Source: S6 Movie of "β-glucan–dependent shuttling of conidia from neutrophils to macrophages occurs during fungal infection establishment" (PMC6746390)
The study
The authors film how neutrophils and macrophages handle fungal spores and spore-like particles, mainly in living zebrafish larvae, and also with mouse cells in culture.

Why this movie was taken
It is the mouse cell-culture part. Neutrophils preloaded with zymosan (yeast cell-wall particles, about 3 µm, rich in β-glucan) were added to adherent bone-marrow-derived macrophages. After a title card, six clips (A–F) run in series. A, B: bright field with green overlay; green is Alexa Fluor 488-labelled zymosan, the cells are unlabelled. C–E: fluorescence; neutrophils green (CellTracker Green), macrophages red (CellTracker Deep Red), zymosan–pHrodo false-coloured blue; pHrodo is dark at neutral pH and fluoresces in acid; frames 3 min apart. F: same colours, wild-type neutrophils with macrophages lacking Dectin-1, a β-glucan receptor; frame interval for this clip unsure (1.5 or 4.1 min). White arrows in paused frames mark points of interest. A clock is printed in at least the last clip; its units are not stated. Scale not stated.

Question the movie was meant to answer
What happens to the zymosan particles, and to the two cell types, over time in shared culture, with and without macrophage Dectin-1?

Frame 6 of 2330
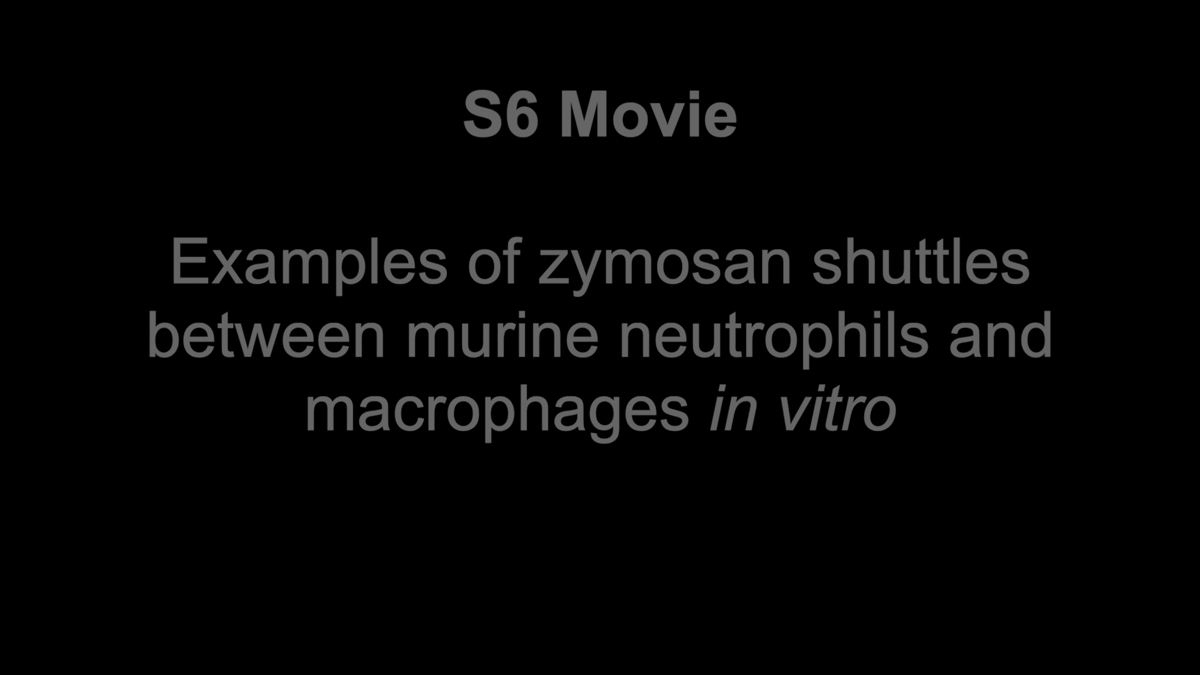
Two kinds of professional phagocyte share this culture: neutrophils, short-lived and fast-crawling, and bone-marrow-derived macrophages, larger, longer-lived and spread on the substrate. Both normally engulf yeast-wall particles by wrapping actin-driven membrane around them. Dectin-1 binds the β-glucan and signals through Syk, while complement receptors and other lectins can also contribute. The enclosed particle then sits in a phagosome that fuses with lysosomes. From other work, macrophage phagosomes acidify within tens of minutes, whereas neutrophil phagosomes often stay near neutral at first because the NADPH oxidase consumes protons, so zymosan–pHrodo brightness will report the compartment's acidity as well as the particle's location.

Here the neutrophils arrive already carrying zymosan, so the experiment asks whether cargo stays with its first owner or reaches a macrophage, and whether macrophage Dectin-1 matters. A particle could change hands by release and re-uptake, by direct transfer at a contact, or by a macrophage eating a whole dying neutrophil; keeping these apart requires seeing that the donor survives.

No cells are visible yet. The title card announces "zymosan shuttles" between the two cell types, which is the authors' interpretation; the starting state of the cells and their cargo remains unknown until the first clip.

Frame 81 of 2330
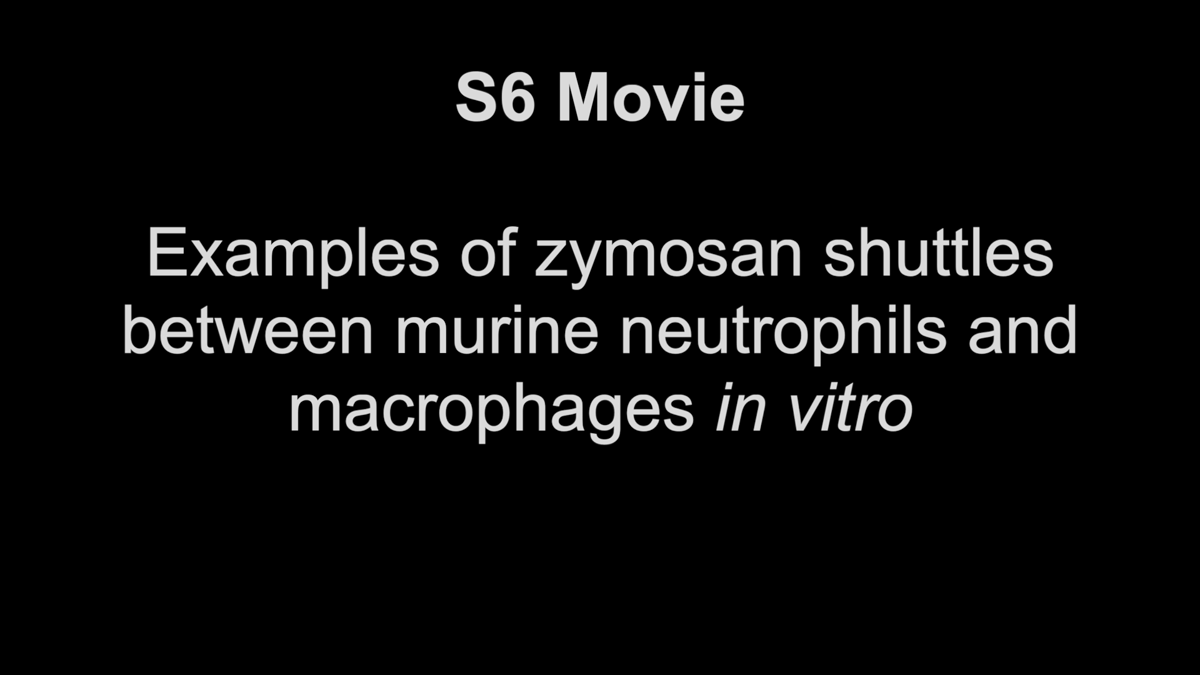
No neutrophil, macrophage or zymosan particle has been shown yet: the title card is still up and beginning to fade, so this interval adds nothing about where the cargo sits or whether it moves.

The first clips set a limit on what can be learned. In A and B the cells are unlabelled, so a neutrophil and a macrophage will have to be told apart by size, spreading and crawling. Alexa Fluor 488 is largely insensitive to pH over most of the phagosomal range, so the zymosan should stay visible whether it is outside a cell, in a near-neutral phagosome or in an acidified one. Those clips can therefore track a particle's position between cells, but not how far its compartment has matured; that has to wait for zymosan–pHrodo in C–F. The title's word "between" leaves direction open, so transfer either way remains possible.

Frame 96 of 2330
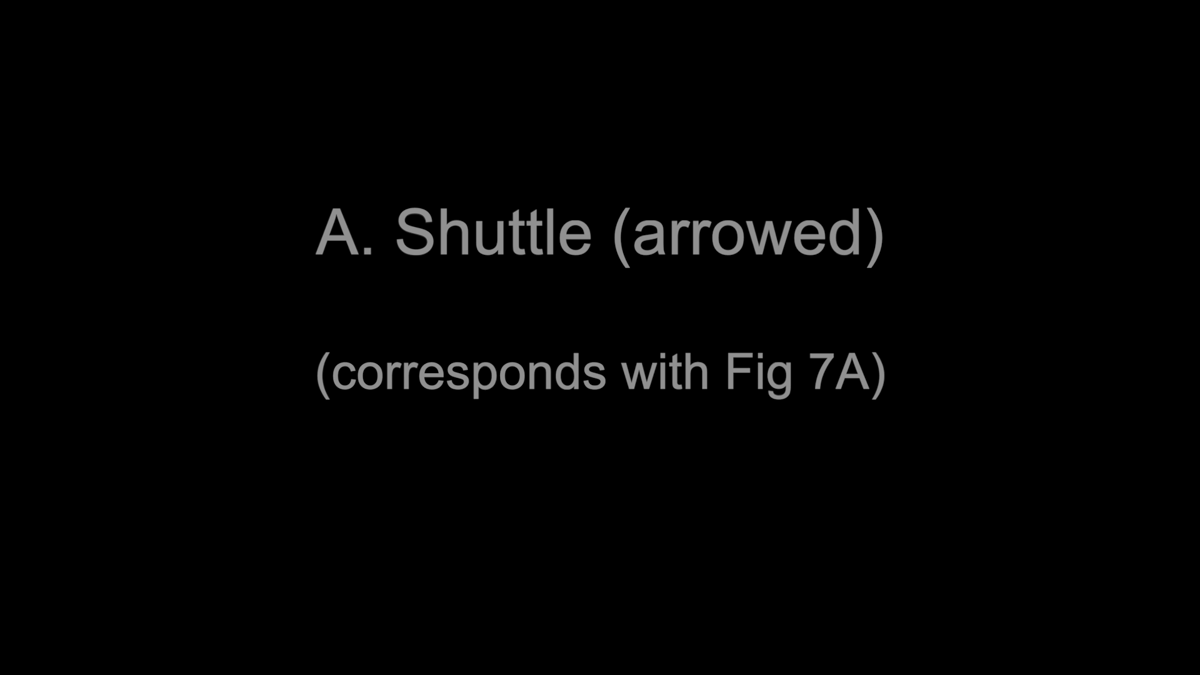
The neutrophils and macrophages are still out of view: the movie has only passed from its title to the card for clip A, which promises a single arrowed "shuttle", so nothing new is known about the cells or their zymosan.

The label is the authors' reading, and the clip can be held to a stricter test. For a true hand-over, one zymosan particle should begin inside a crawling neutrophil, moving with its body, then stay behind with a spread macrophage as the neutrophil crawls away intact. If the neutrophil instead rounds up and vanishes into the macrophage along with its cargo, that would be uptake of a whole cell, probably a dying one. A particle lying free between the two cells would point to expulsion and re-uptake. In bright field, a particle resting above or below a cell can look internalised, so shared movement with the cell will be the better evidence of ownership.

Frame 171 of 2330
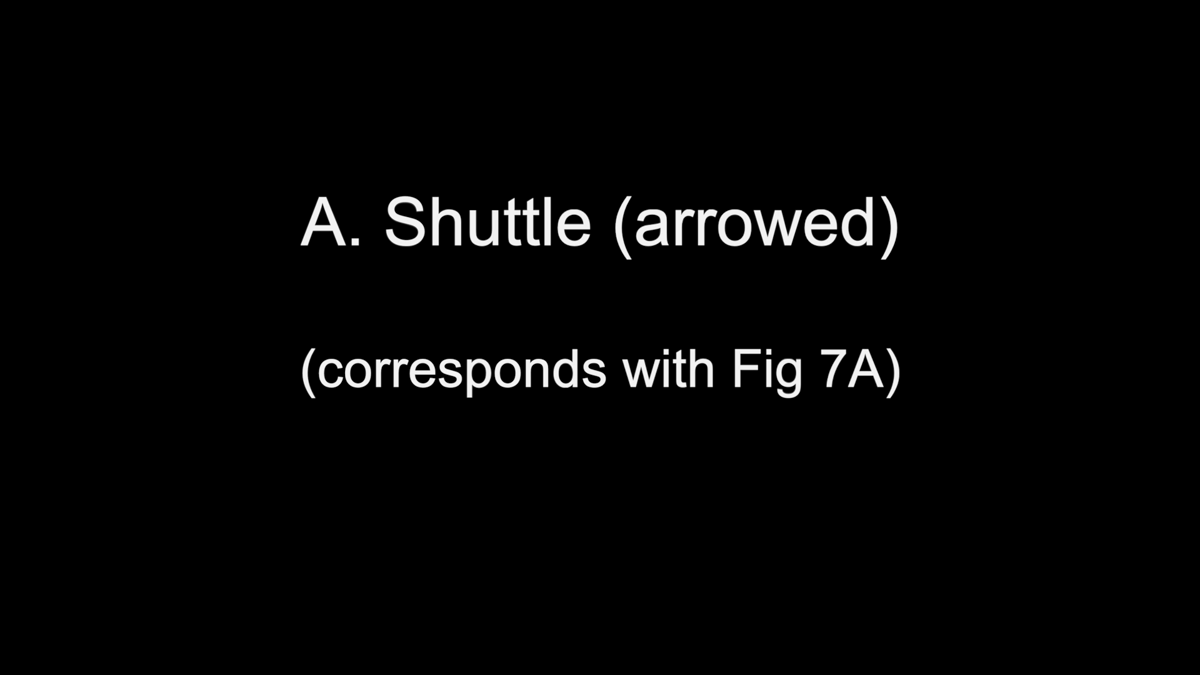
The neutrophils and macrophages have still not been shown: the card for clip A stays up throughout, so this interval says nothing about where the zymosan sits, whether the neutrophils are alive, or whether any particle has moved.

One point of biology bears on how the coming clip should be read. The neutrophils were loaded before they met the macrophages, so the first living frame will catch a process already under way, with some particles probably sealed in neutrophil phagosomes and others perhaps only stuck to the surface or carried over free in the medium. A macrophage could pick up any of these. Zymosan already inside a macrophage at the start therefore cannot be counted as handed over; only a particle followed from a moving neutrophil into its new owner can.

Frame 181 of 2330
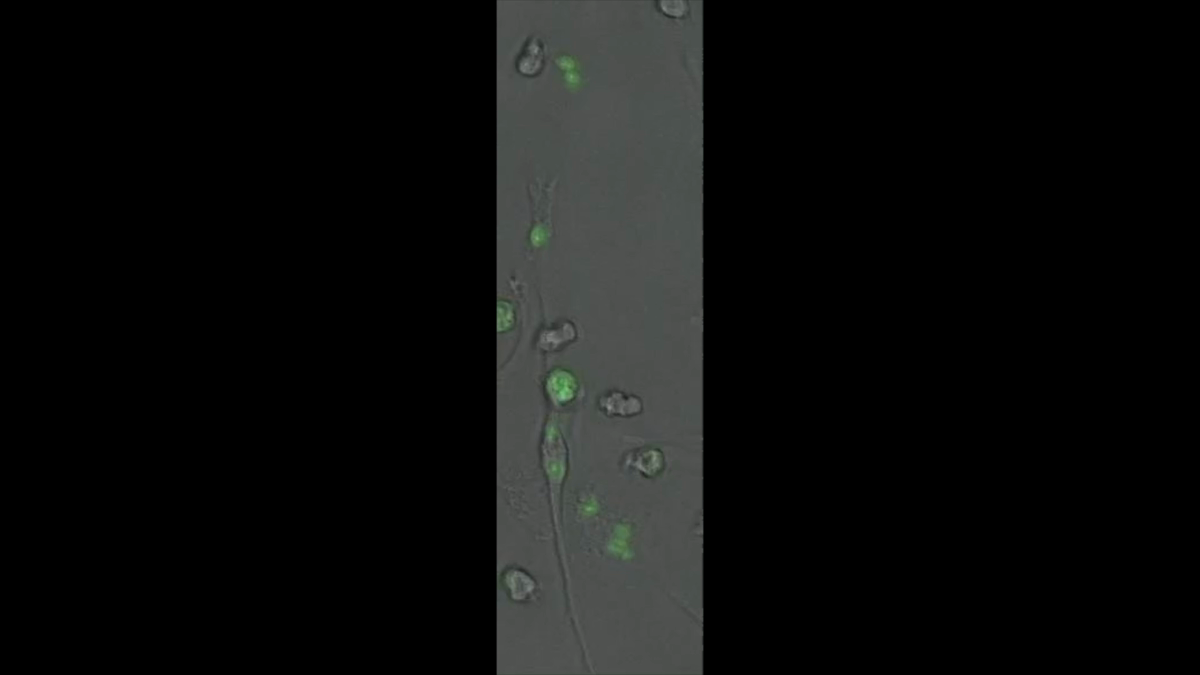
The culture opens with zymosan already spread unevenly among its phagocytes. A long, spindle-shaped cell with a drawn-out process is probably a macrophage, a common shape for adherent bone-marrow-derived macrophages. It already holds zymosan signal toward both ends of its body, so that cargo cannot be credited to a transfer seen here. The small, compact, irregular cells around it are probably neutrophils; several carry little or no zymosan, so loading was patchy or some have already lost their particles.

A round cell filled with granular zymosan signal abuts one end of the spindle cell. It could be a heavily loaded neutrophil in position to donate, but its roundness also fits a dying cell or a poorly spread macrophage. Other zymosan lies in clumps with no clear cell outline, either free or inside very thin cells, which keeps uptake from the medium possible. This single moment shows contact but no movement, so neither the donor's health nor any transfer can be judged yet.

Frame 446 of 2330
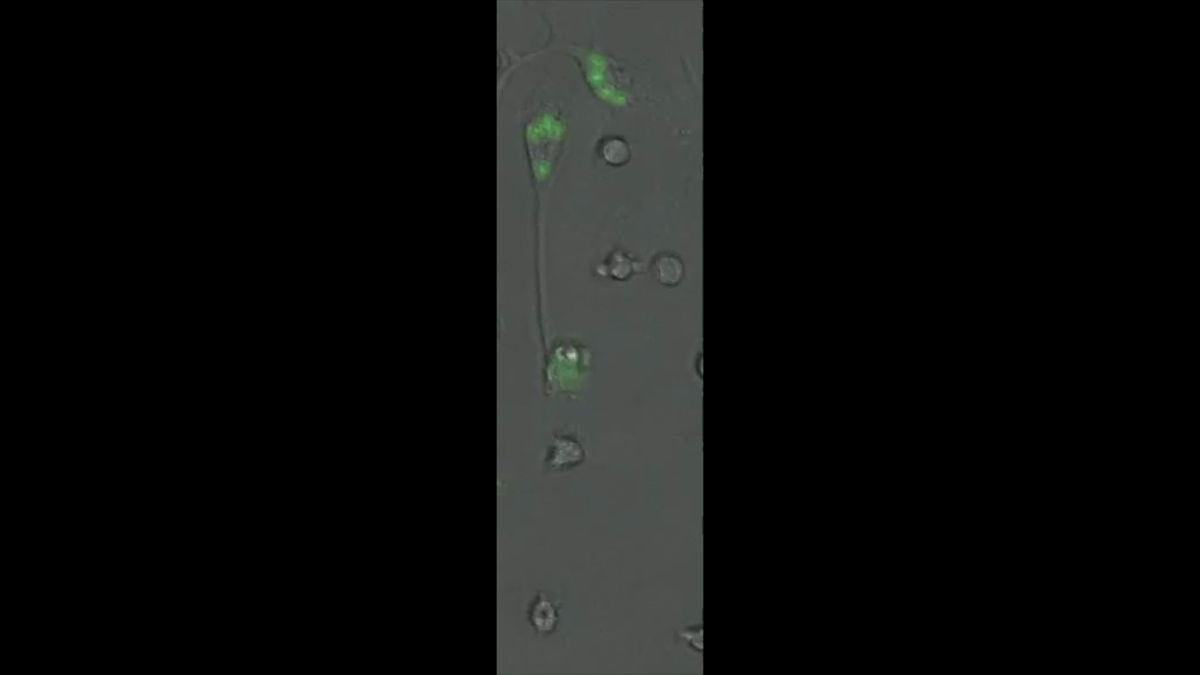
The spindle-shaped macrophage crawls past the round loaded cell, carrying its own zymosan, which confirms internal or firmly held cargo. On the way it gathers more without any neutrophil donor: it reaches one separate particle in its path, then a second just ahead of its thin front, and both join a growing cluster there. Direct pickup of loose zymosan is therefore a working route in this culture. The body then stalls and becomes teardrop-shaped, and the long tail shortens until its tip lies beside the round cell, as expected when rear adhesions release and actomyosin pulls the tail in.

The round cell keeps its cargo and hardly moves while many neutrophils brush past. It is only slightly larger than they are, so it is probably a neutrophil distended by its load, though a poorly spread or dying cell is not excluded. Later its contents become polarised, with a refractile, zymosan-poor part on one side and the zymosan massed on the other, and the refractile part shifts around the mass. In the last view the cell looks flattened and its zymosan diffuse. No cargo has moved from it to the macrophage yet.

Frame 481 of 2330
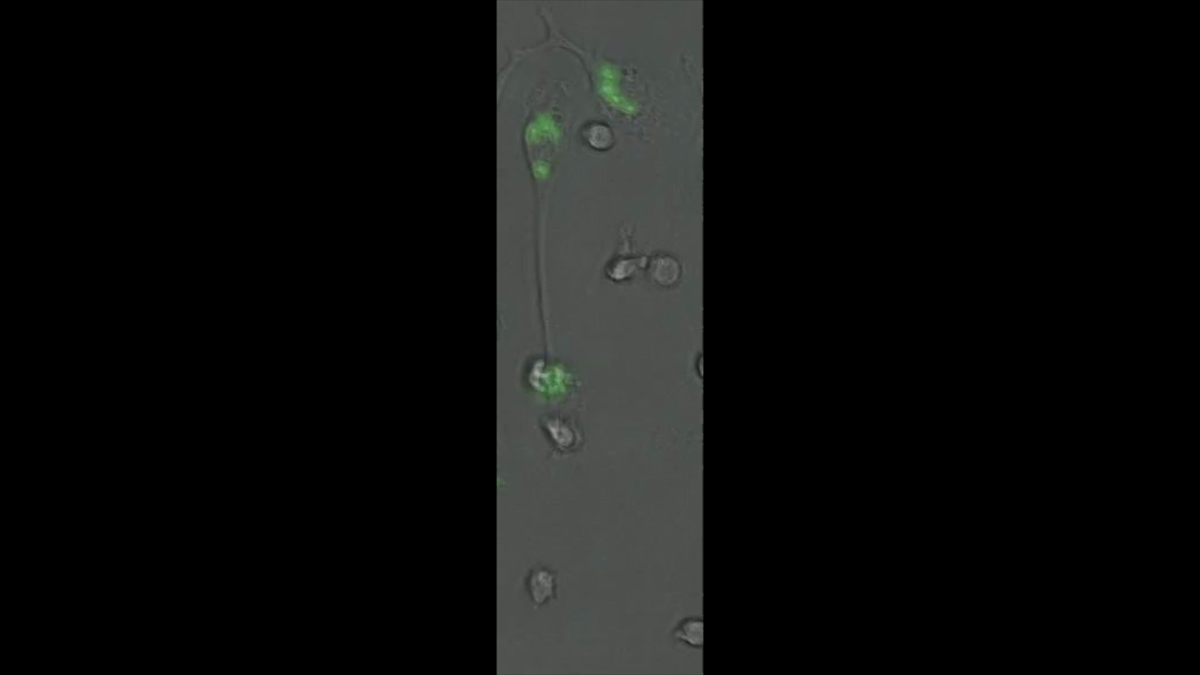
The zymosan-rich cell now sits directly on the tip of the macrophage's tail, then the clip is held still, so the change comes from one short step. Its zymosan is again a compact granular cluster, lying against the tail, while the refractile, zymosan-poor part lies on the far side. The diffuse look just before was therefore brief, a passing change of shape or focus. Cargo collected at the contact, with the rest of the cell away from it, is the arrangement expected of a donor about to part from its load, although two overlapping cells could look similar.

The arrow marks this junction, so the authors regard it as the site of the hand-over. Cargo has not visibly crossed: the tail carries no zymosan, and the macrophage's front and rear clusters keep their places. The tail may be a membrane tether or simply a rear adhesion caught there.

An unloaded neutrophil crawls closer below, and another touches its round neighbour with a short protrusion, showing that contact alone is common and need not move cargo.

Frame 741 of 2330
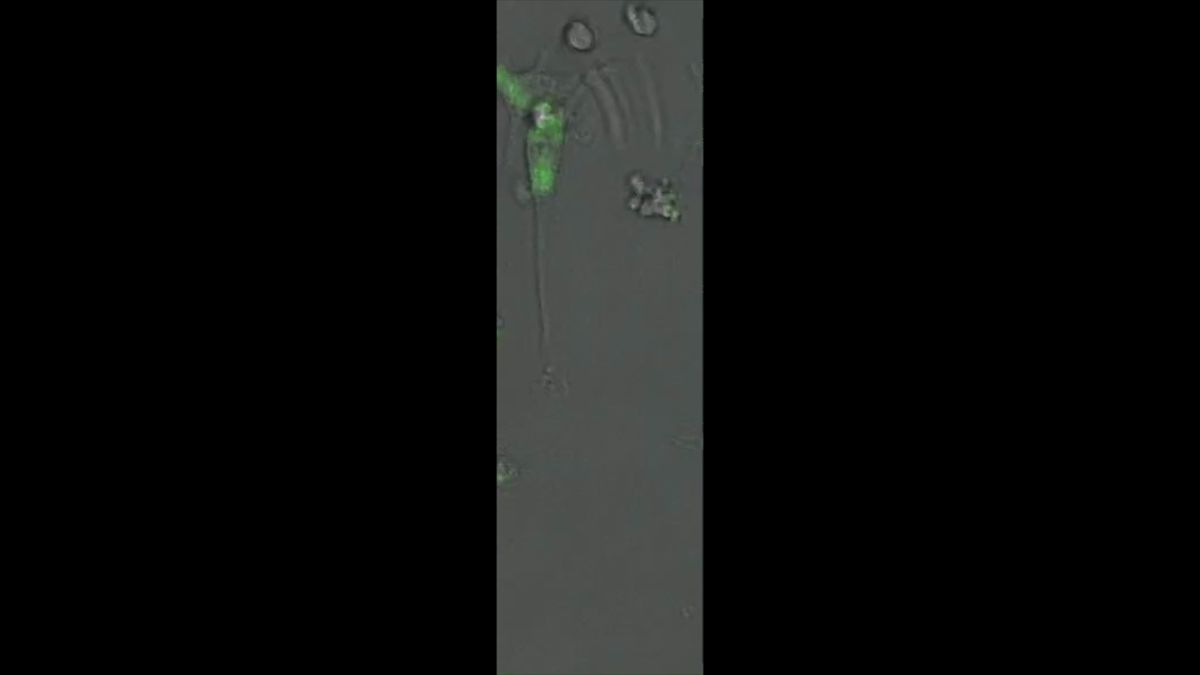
The neutrophil-like cell parts from its zymosan, and the macrophage hauls the whole cluster up its tail and into its body. Over three views the refractile part pulls away from the tail tip, joined briefly to the mass by a thin zymosan-bearing neck, and spreads a thin, granular sheet. It is then gone from view, having taken only a trace of zymosan; most of the load stays on the tail as a compact mass. It probably crawled out of the narrow field as a living donor, but its exit is not seen and collapse cannot be excluded.

The tail is a working route for cargo, not merely a caught rear adhesion. The mass creeps at first, then travels faster and joins the rear cluster, which enlarges. The tail tip and cell body hardly move meanwhile, so tail retraction cannot explain the travel. Dynein carrying phagosomes along microtubules, or rearward actin flow dragging surface-bound particles, is more likely; the mass is wider than the tail, so inside or outside is unresolved. Pale swellings on the tail may be displaced membrane.

Finally, a refractile cell overlaps the macrophage's front, while a blebbed, probably dying cell or aggregate nearby carries some zymosan.

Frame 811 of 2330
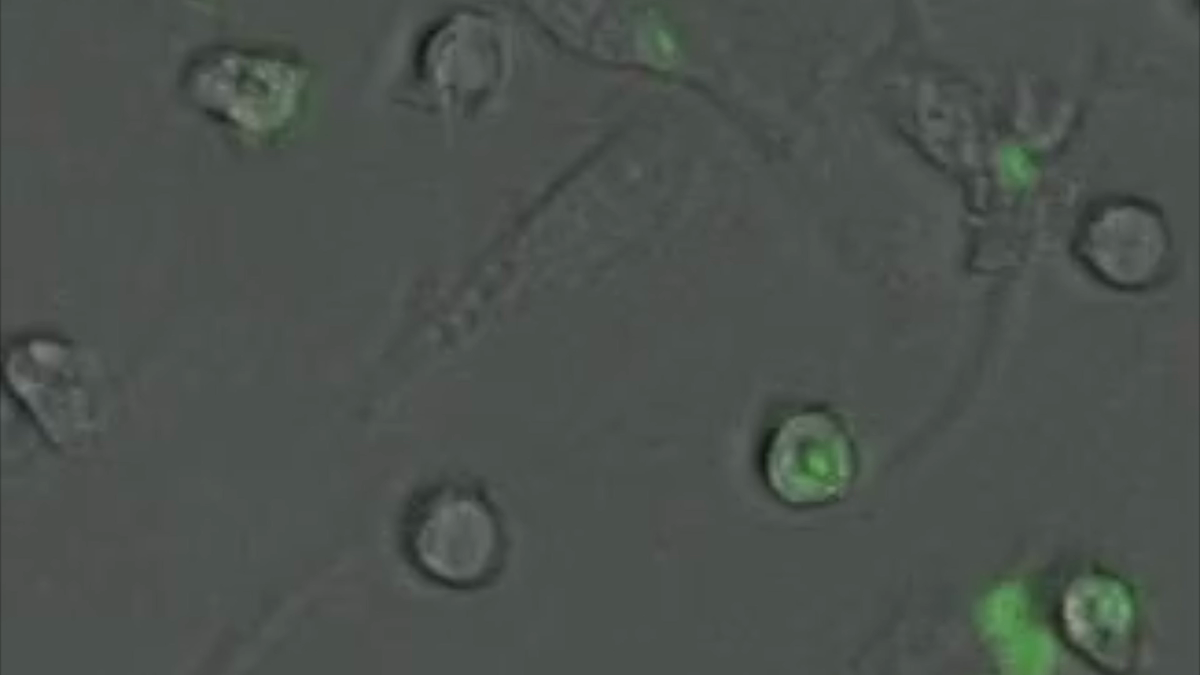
Clip A ended with the donor's fate unresolved, and clip B opens on a different group of cells in which neutrophils and macrophages are easier to tell apart. The compact, refractile, mostly round cells are probably neutrophils, still thick and weakly spread. The thin, elongated cells with long processes are probably macrophages, flattened by broad adhesion to the substrate.

Cargo is again uneven. Several round cells show no zymosan, while one holds a distinct spot well inside its outline, as expected of an engulfed particle. It sits near the trailing process of a macrophage that already carries a zymosan spot of its own, so it is a plausible donor, but contact is not clear. Another loaded round cell abuts a large zymosan mass, probably in a spread macrophage, where direction of transfer cannot be inferred. The central elongated macrophage has no visible zymosan, so any cargo it gains would be new. No transfer has been shown here yet.

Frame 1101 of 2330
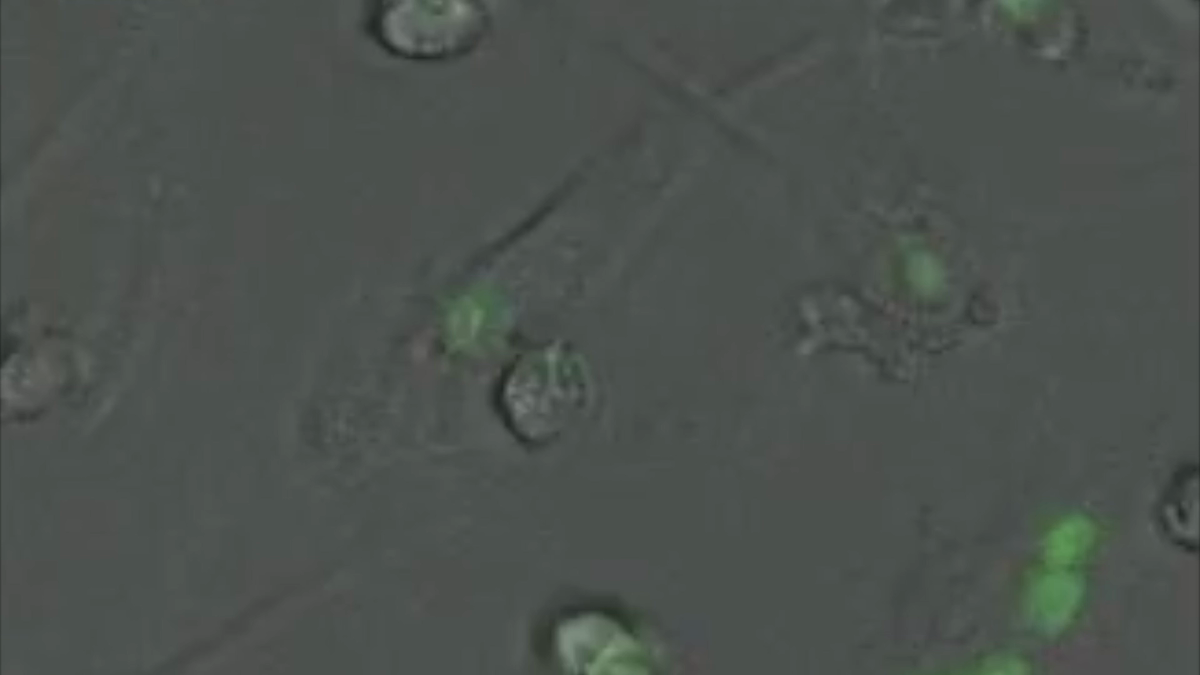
The central macrophage takes a zymosan particle from a neutrophil that stays intact. The donor is the loaded neutrophil that began near the trailing process; it crawls beside the macrophage, then below it, and can be followed to the hand-over. The macrophage meanwhile draws back from its long forward process, then re-extends a broad, thin front to this neutrophil. The neutrophil's zymosan gathers on the side facing that front. In the next view the zymosan lies at and beyond the neutrophil's edge, and one view later a compact spot sits apart from it, within the macrophage's front. The spot then moves with the macrophage, so it is firmly held, probably in a phagosome.

The donor keeps its outline, goes on changing shape and crawling, and retains only faint zymosan, roughly a quarter or less of its earlier signal. This is transfer from a living-looking cell, not uptake of a whole one. Exit falls between two views, so very brief exposure to medium remains possible. A second, heavily loaded neutrophil lies against the donor and passes close by without losing its load.

The right-hand macrophage ruffles and creeps while keeping its own spot. The big zymosan mass stays put after its loaded neighbour leaves.

